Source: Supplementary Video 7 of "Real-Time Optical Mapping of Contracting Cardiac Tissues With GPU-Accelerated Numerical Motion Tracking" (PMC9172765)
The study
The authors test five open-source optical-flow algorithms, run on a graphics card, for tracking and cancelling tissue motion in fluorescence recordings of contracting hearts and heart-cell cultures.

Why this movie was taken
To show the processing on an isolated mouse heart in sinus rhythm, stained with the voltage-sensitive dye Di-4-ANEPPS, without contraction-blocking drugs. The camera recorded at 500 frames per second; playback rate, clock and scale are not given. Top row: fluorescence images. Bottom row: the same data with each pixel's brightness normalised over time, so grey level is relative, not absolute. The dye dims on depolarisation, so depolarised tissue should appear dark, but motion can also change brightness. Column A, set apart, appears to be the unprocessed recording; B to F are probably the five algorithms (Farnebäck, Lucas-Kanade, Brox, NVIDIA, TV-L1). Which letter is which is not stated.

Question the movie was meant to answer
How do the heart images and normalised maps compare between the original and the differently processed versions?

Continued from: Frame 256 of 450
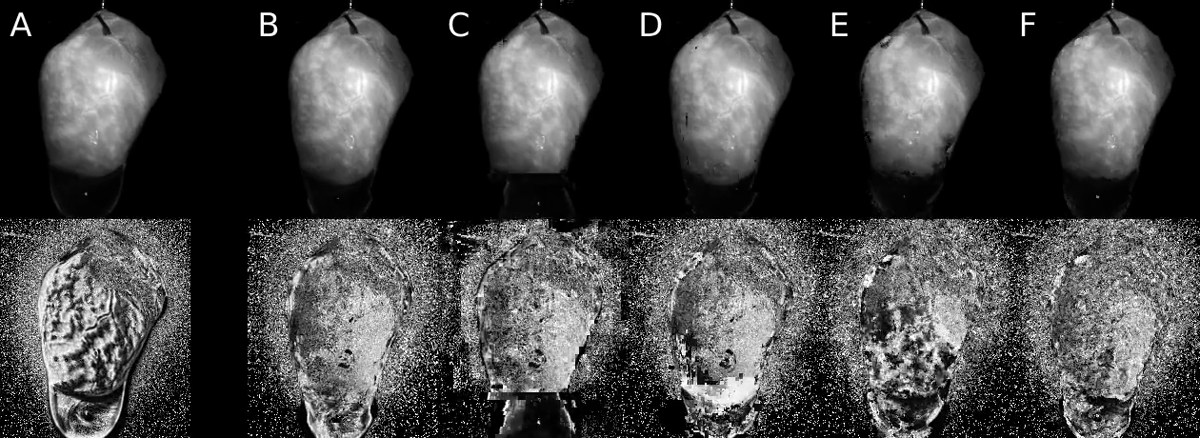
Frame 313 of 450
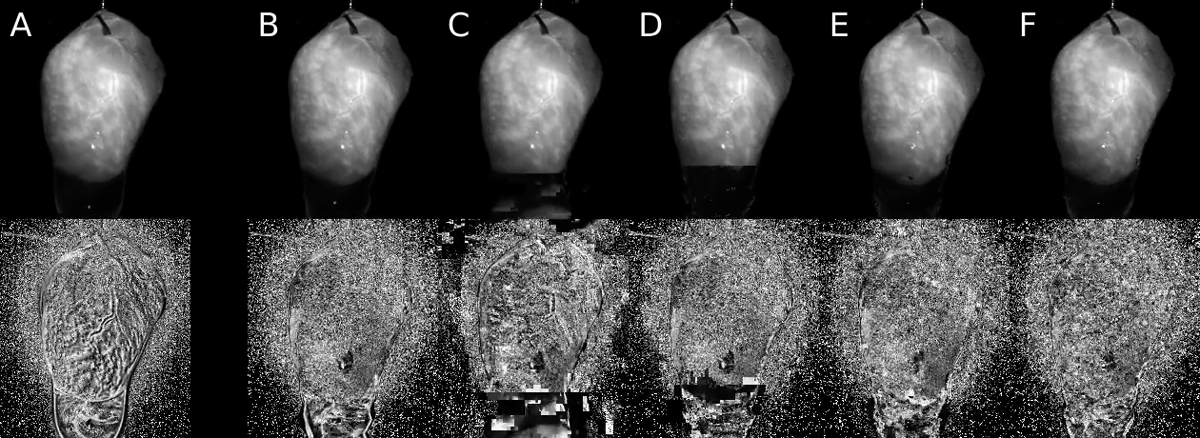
The ventricles go from peak contraction through relaxation for a third time. Map shading is strongest about 24 movie frames after the upstroke, with the left flank dark and the right flank and apex light. It is much weaker ten frames later in B, C and F, though D keeps more, and no dark front crosses. In the stabilised images, however, the flanks stay unequally bright and half-recover only 50 to 57 frames after the upstroke, and the wall's return takes about as long. So the fast step again belongs to the normalisation, and relaxation itself is gradual, probably as calcium uptake frees cross-bridges and the chambers refill.

The basal patch returns at frame 298, beginning below the suspension point and moving rightward, and is seen in A as well. It keeps the 48.5-frame spacing. The wall's shift toward its pre-beat position then quickens in the last frames here, consistent with atrial contraction.

The faint reversed shading also returns, then fades. E's false patches stay strong when A's relief first weakens and vanish only later, so they do not simply follow A's relief. C's contours reappear at the same late phase, marking a repeatable tracking failure.

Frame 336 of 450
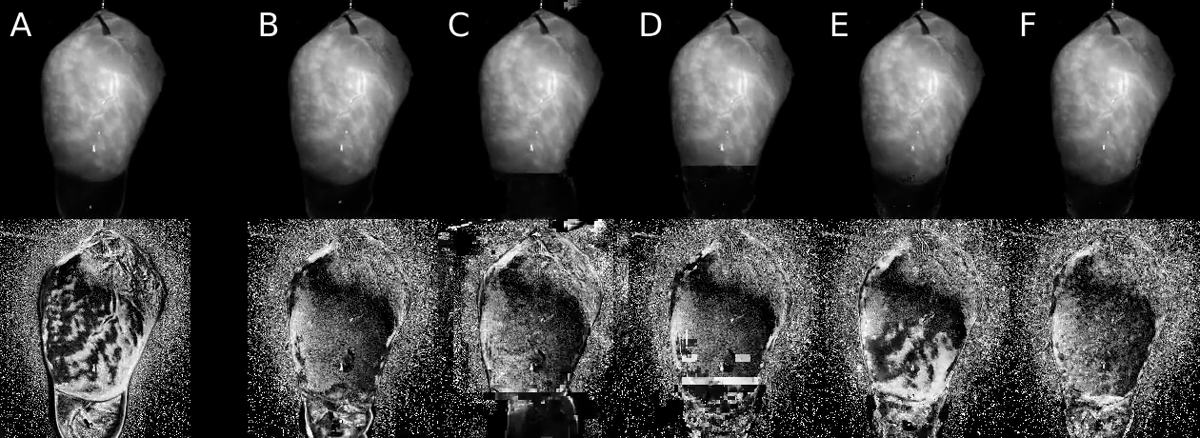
The ventricles fire a fourth recorded beat after a late-diastolic stretch. The wall completes its shift by about frame 323 in the heart images and then barely moves until excitation. That shift, already under way before this interval, follows the basal activation at frame 298 and ends some 24 ms before the wave reaches mid-ventricle, if every camera frame is shown. This order favours atrial contraction helping to fill relaxed ventricles while the atrioventricular node delays the impulse. The first ventricular darkening, near frame 333, comes about 35 frames after the basal patch, much as before.

The wave is then caught mid-climb. All five processed ventricles go from light to having a dark band below the still-light base within about four movie frames, while the lower left flank is already paler, as transient outward potassium current probably starts repolarisation. A darkens too within unchanged contours, so voltage shows even through motion. The upstroke falls some 97 frames after the last, again twice the basal interval.

A's relief had grown before the upstroke, but coming contraction inside the normalisation window may add to it. The maps' brightening near frame 315 again leads the upstroke by about 20 frames.

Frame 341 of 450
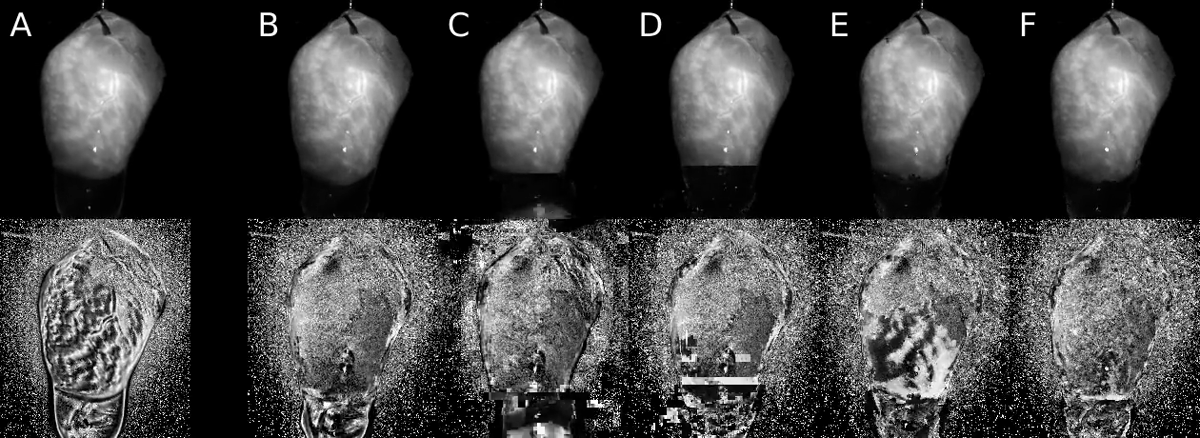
The ventricles finish depolarising and enter early repolarisation for a fourth time. The dark band below the base is down to a remnant along its upper-left edge after one movie frame and nearly gone after two, while the left and upper ventricle pale first. Transient outward potassium current probably cuts the spike short here as sodium channels inactivate; the right-hand flank again lags behind its sharp border.

The small dark patch at the base, at the upper-left end of the climbing wave, never quite matches its surroundings: it is faint just after the sweep and then stands out more over the next two or three frames in B to E, as the tissue around it pales. Slow recovery where activation ended could explain that, as could shading when contraction starts. It sits left of the site that darkens twice per ventricular beat, so it is probably a separate event.

A's contours hold while its dark area fades, then become finer in the last two frames, so calcium-driven shortening probably starts some 8 ms after the wave's mid-climb, if every camera frame is shown. C's new contours on the upper right arise with it, suggesting motion outrunning tracking.

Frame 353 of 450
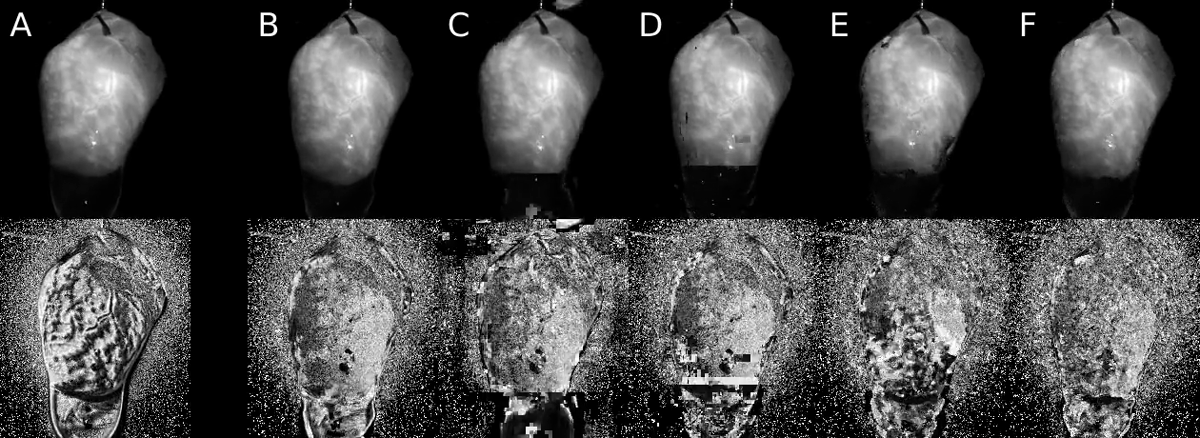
The ventricles pass from early repolarisation into contraction for a fourth time. The right-hand flank loses its dark shading first, then the apex, clearest in B. This repeated order fits regional differences in potassium current, though contraction is already starting.

The small left-hand basal patch fades before a dark arc appears near frame 346 just right of it and slides toward the upper right over two or three movie frames, strongest in B to E. It again comes 48 to 49 frames after the preceding basal event and repeats that event's site and direction. Mouse ventricular activation normally takes about 10 ms, and this arc trails the main sweep by roughly 20 ms if every camera frame is shown, so late ventricular activation is unlikely. Atrial tissue depolarising at twice the ventricular rate fits better. No ventricular front follows, as expected if the node blocks every second impulse.

The right flank then brightens and the left darkens without a front, while A's relief coarsens. Cross-bridges are probably shortening and twisting the wall, changing its lighting. E's patches fragment and gaps reopen in D's and E's hearts as deformation strains tracking.

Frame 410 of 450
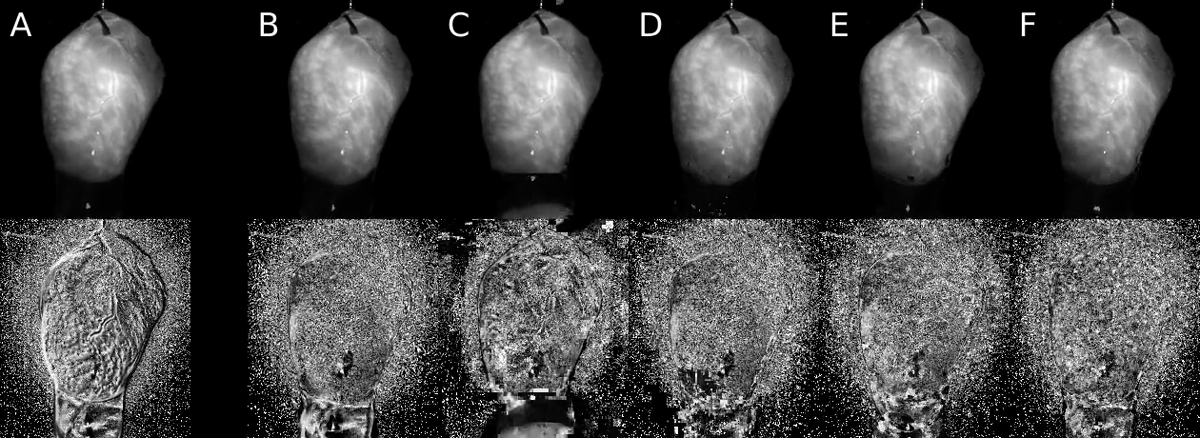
The ventricles pass from peak contraction through relaxation for a fourth time, and the strongest shading shows that contraction involves more than twist. About 23 movie frames after the upstroke, darkness covers the base as well as the left flank, while the right flank and apex are light. Basal darkening suggests that the wall also shortens lengthwise and tilts. Ten frames later the map contrast is much reduced in B, C and F without a dark front, but the flanks stay unequally bright in the stabilised images and half-recover only some 50 to 56 frames after the upstroke. Relaxation is therefore again gradual, probably paced by calcium uptake, recoil and refilling.

A's relief flattens first near the base, persists lower down, then returns as fine contours across the base and right side, so different regions probably return at different times.

At frame 395 the base darkens and the spot moves rightward, 48 to 49 frames after the last such event. The left flank's faint lightening also recurs, then fades. E's false patches outlast the shading before clearing, whereas C's late contours reappear.

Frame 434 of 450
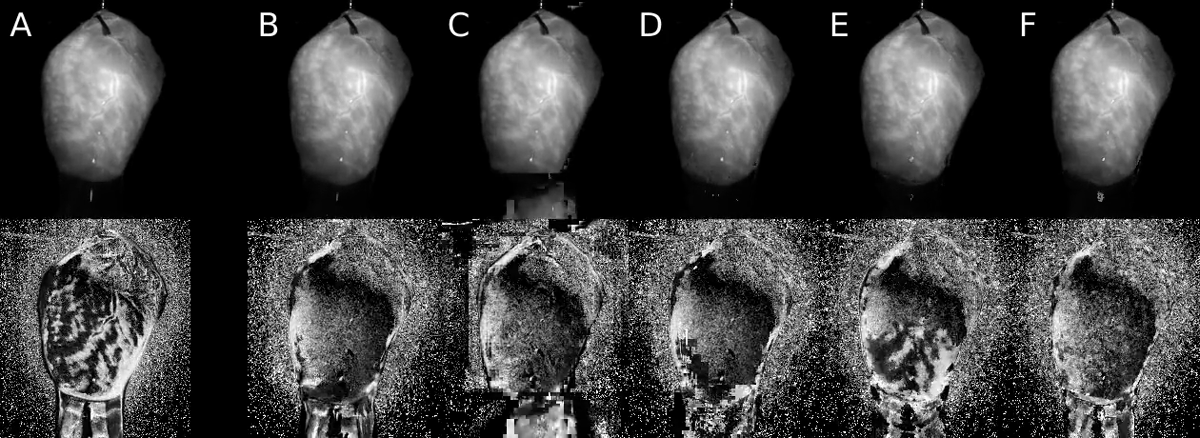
The ventricles fire a fifth recorded beat, about 97 movie frames after the last, so the rhythm stays steady throughout. The wall's late-diastolic shift in the heart images is well under way here and nearly complete by about frame 422, some 20 ms or more before the upstroke if every camera frame is shown. It follows the basal activation at frame 395, and its repetition strengthens the case for atrial contraction pushing fluid into relaxed ventricles while the atrioventricular node delays the impulse. The bright strip at the upper-left margin grows over the same period, fitting a moving atrial appendage. A's relief jumps slightly later than the wall moves, probably because the normalisation window then also takes in the coming contraction.

The maps brighten from below upward near frame 412, again about 20 frames before each region's upstroke. The myocardium then darkens low down near frame 431, about 36 frames after the basal patch, and the front nears the base three frames later. The darkest band borders the light base and the lower left flank is already paler, probably repolarising. A darkens too, beneath its contours.

C's sharp-edged right-flank shade and E's patches appear beforehand, so motion probably contributes to them.

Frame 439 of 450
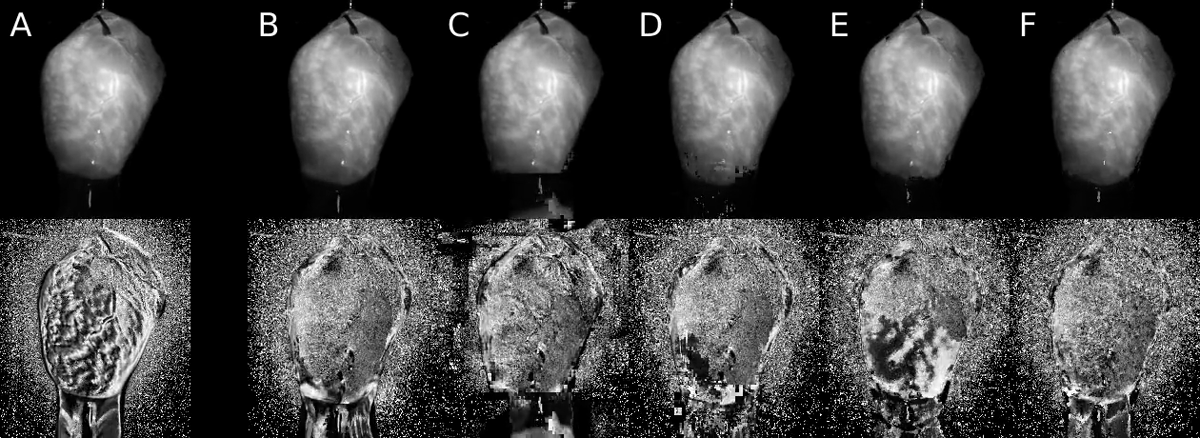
The ventricles finish depolarising and enter early repolarisation for a fifth time. The dark band below the base is only a faint remnant after one movie frame and gone after two. The left and upper ventricle pale first, while the right-hand flank lags behind its sharp border. Sodium channels probably inactivate here as transient outward potassium current cuts the spike short.

The small patch at the upper-left base is faint once the band fades, then stands out over the last three frames, clearest in D. It sits where the band had already been dark, so that myocardium has fired and should still be refractory. Slower recovery there, while its surroundings pale, or shading as contraction begins, could each explain it. The tissue just to its right, which darkens twice per ventricular beat, is not active at this moment.

A's dark regions fade while its contours largely hold, then the relief turns finer in the last two frames, about 8 ms or more after the mid-climb stage if every camera frame is shown. Calcium-driven shortening probably starts here. C's upper-right contours appear slightly sooner, repeating its tracking failure near contraction onset.

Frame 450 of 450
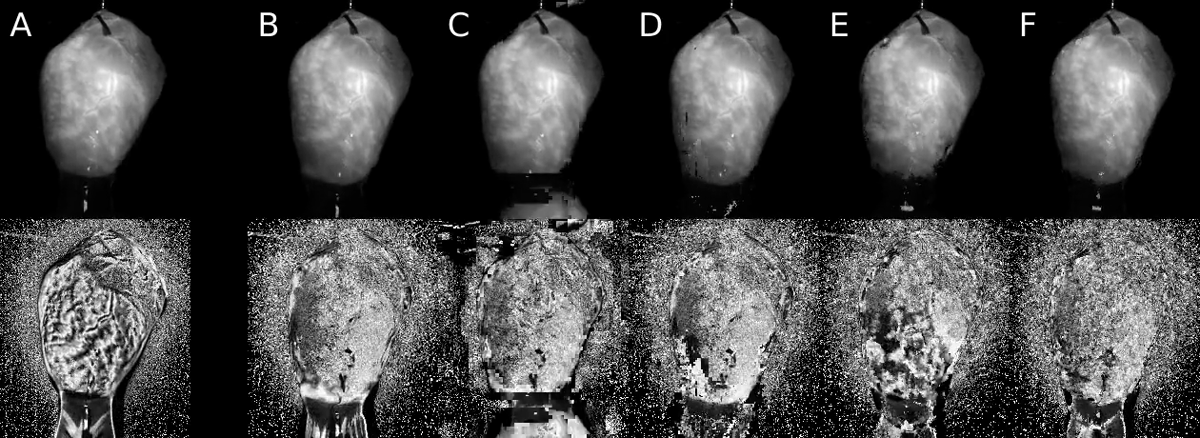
The ventricles pass from early repolarisation into contraction for a fifth time, and the movie ends before peak shading. The right-hand flank loses its dark shading first while the lower ventricle stays darker, clearest in B, again fitting regional differences in potassium current. At frame 444 a dark arc crosses the base toward the upper right and soon fades. It is the tenth such event, and all are evenly spaced by about 48.5 movie frames (97 ms if every camera frame is shown), exactly two per ventricular beat. Atrial tissue is the likeliest source, with only alternate impulses reaching the ventricles; no ventricular front follows this one.

Over the last four or so frames the left flank darkens and the right lightens, while A's relief coarsens: cross-bridges are probably twisting and shortening the wall. C's contours largely fade, E's patches fragment, and gaps reopen in D and E.

Across five beats, tracking reveals the voltage sweep that motion obscures in A, most consistently in B and F, and brief basal activity as well, but it cannot remove the lighting change contraction itself produces.

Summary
An isolated mouse heart beats under its own pacemaker, but its base appears to fire twice for every ventricular beat. A small patch below the suspension point, probably atrial tissue, darkens for two or three frames at ten evenly spaced moments from frame 7 to 444, about 48.5 frames apart (97 ms, near 618 per minute, if every camera frame is shown). Five ventricular upstrokes, near frames 43, 140, 238, 335 and 433, lie about 97 frames apart (near 309 per minute). Each begins some 35 frames (70 ms) after every second patch, so 2:1 atrioventricular conduction is likely. Between patch and upstroke the wall shifts and then stops, probably from filling with atrial contraction. The low ventricle darkens first, and the front reaches the base within a few frames, fitting Purkinje delivery and gap-junction spread. Repolarisation starts quickly, with the right flank and apex lagging. Contraction motion begins about 3 to 4 frames after mid-climb and peaks about 25 frames after the upstroke, with opposed flank shading. Both recover gradually, half-way by some 45 to 60 frames. The movie ends in early contraction.

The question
The movie answers this partly. The heart images look similar, but gaps open in D and E during contraction (frame 450). The maps differ more. In A, relief from wall motion breaks up the voltage signal, though darkening still shows at frames 141 and 238. B to F share the dark activated territory in those frames. B and F show it most evenly; C adds false contours at some phases; D is mostly clean, with blocky errors at the apex; E's lower ventricle is patchy through much of each beat. Contraction shading survives in all. The grey levels behave as if scaled within a moving window of about 40 frames: maps brighten some 20 frames before each upstroke and shading fades faster than in the heart images, so neither should be read as physiology. Without a motion-free recording or a letter key, neither accuracy nor algorithm can be judged.

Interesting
1. The base fires twice per ventricular beat (frames 201 and 250), suggesting 2:1 atrioventricular block. Isolated mouse hearts can show such block (PMC10663365), and it has been reported with this dye (PMC8222999). I am fairly sure of the timing, moderately sure the source is atrial. An ECG with an atrial electrode, and slower atrial pacing to restore 1:1 conduction, would test it.

2. The right flank and apex repolarise late in every beat (frame 341), perhaps because transient outward potassium current differs by region. I am moderately sure of the delay but less sure of the cause, since the flank's sharp border suggests a motion or normalisation artefact. Ratiometric mapping with and without blebbistatin, then 4-aminopyridine, would separate these.

3. A dim, rounded body below the apex at frame 1 has become a narrow neck by frame 450. It is probably a drop of perfusate, which could load the apex and disturb tracking there. I am fairly sure of the shape change, unsure of any effect; immersing the heart would test it.

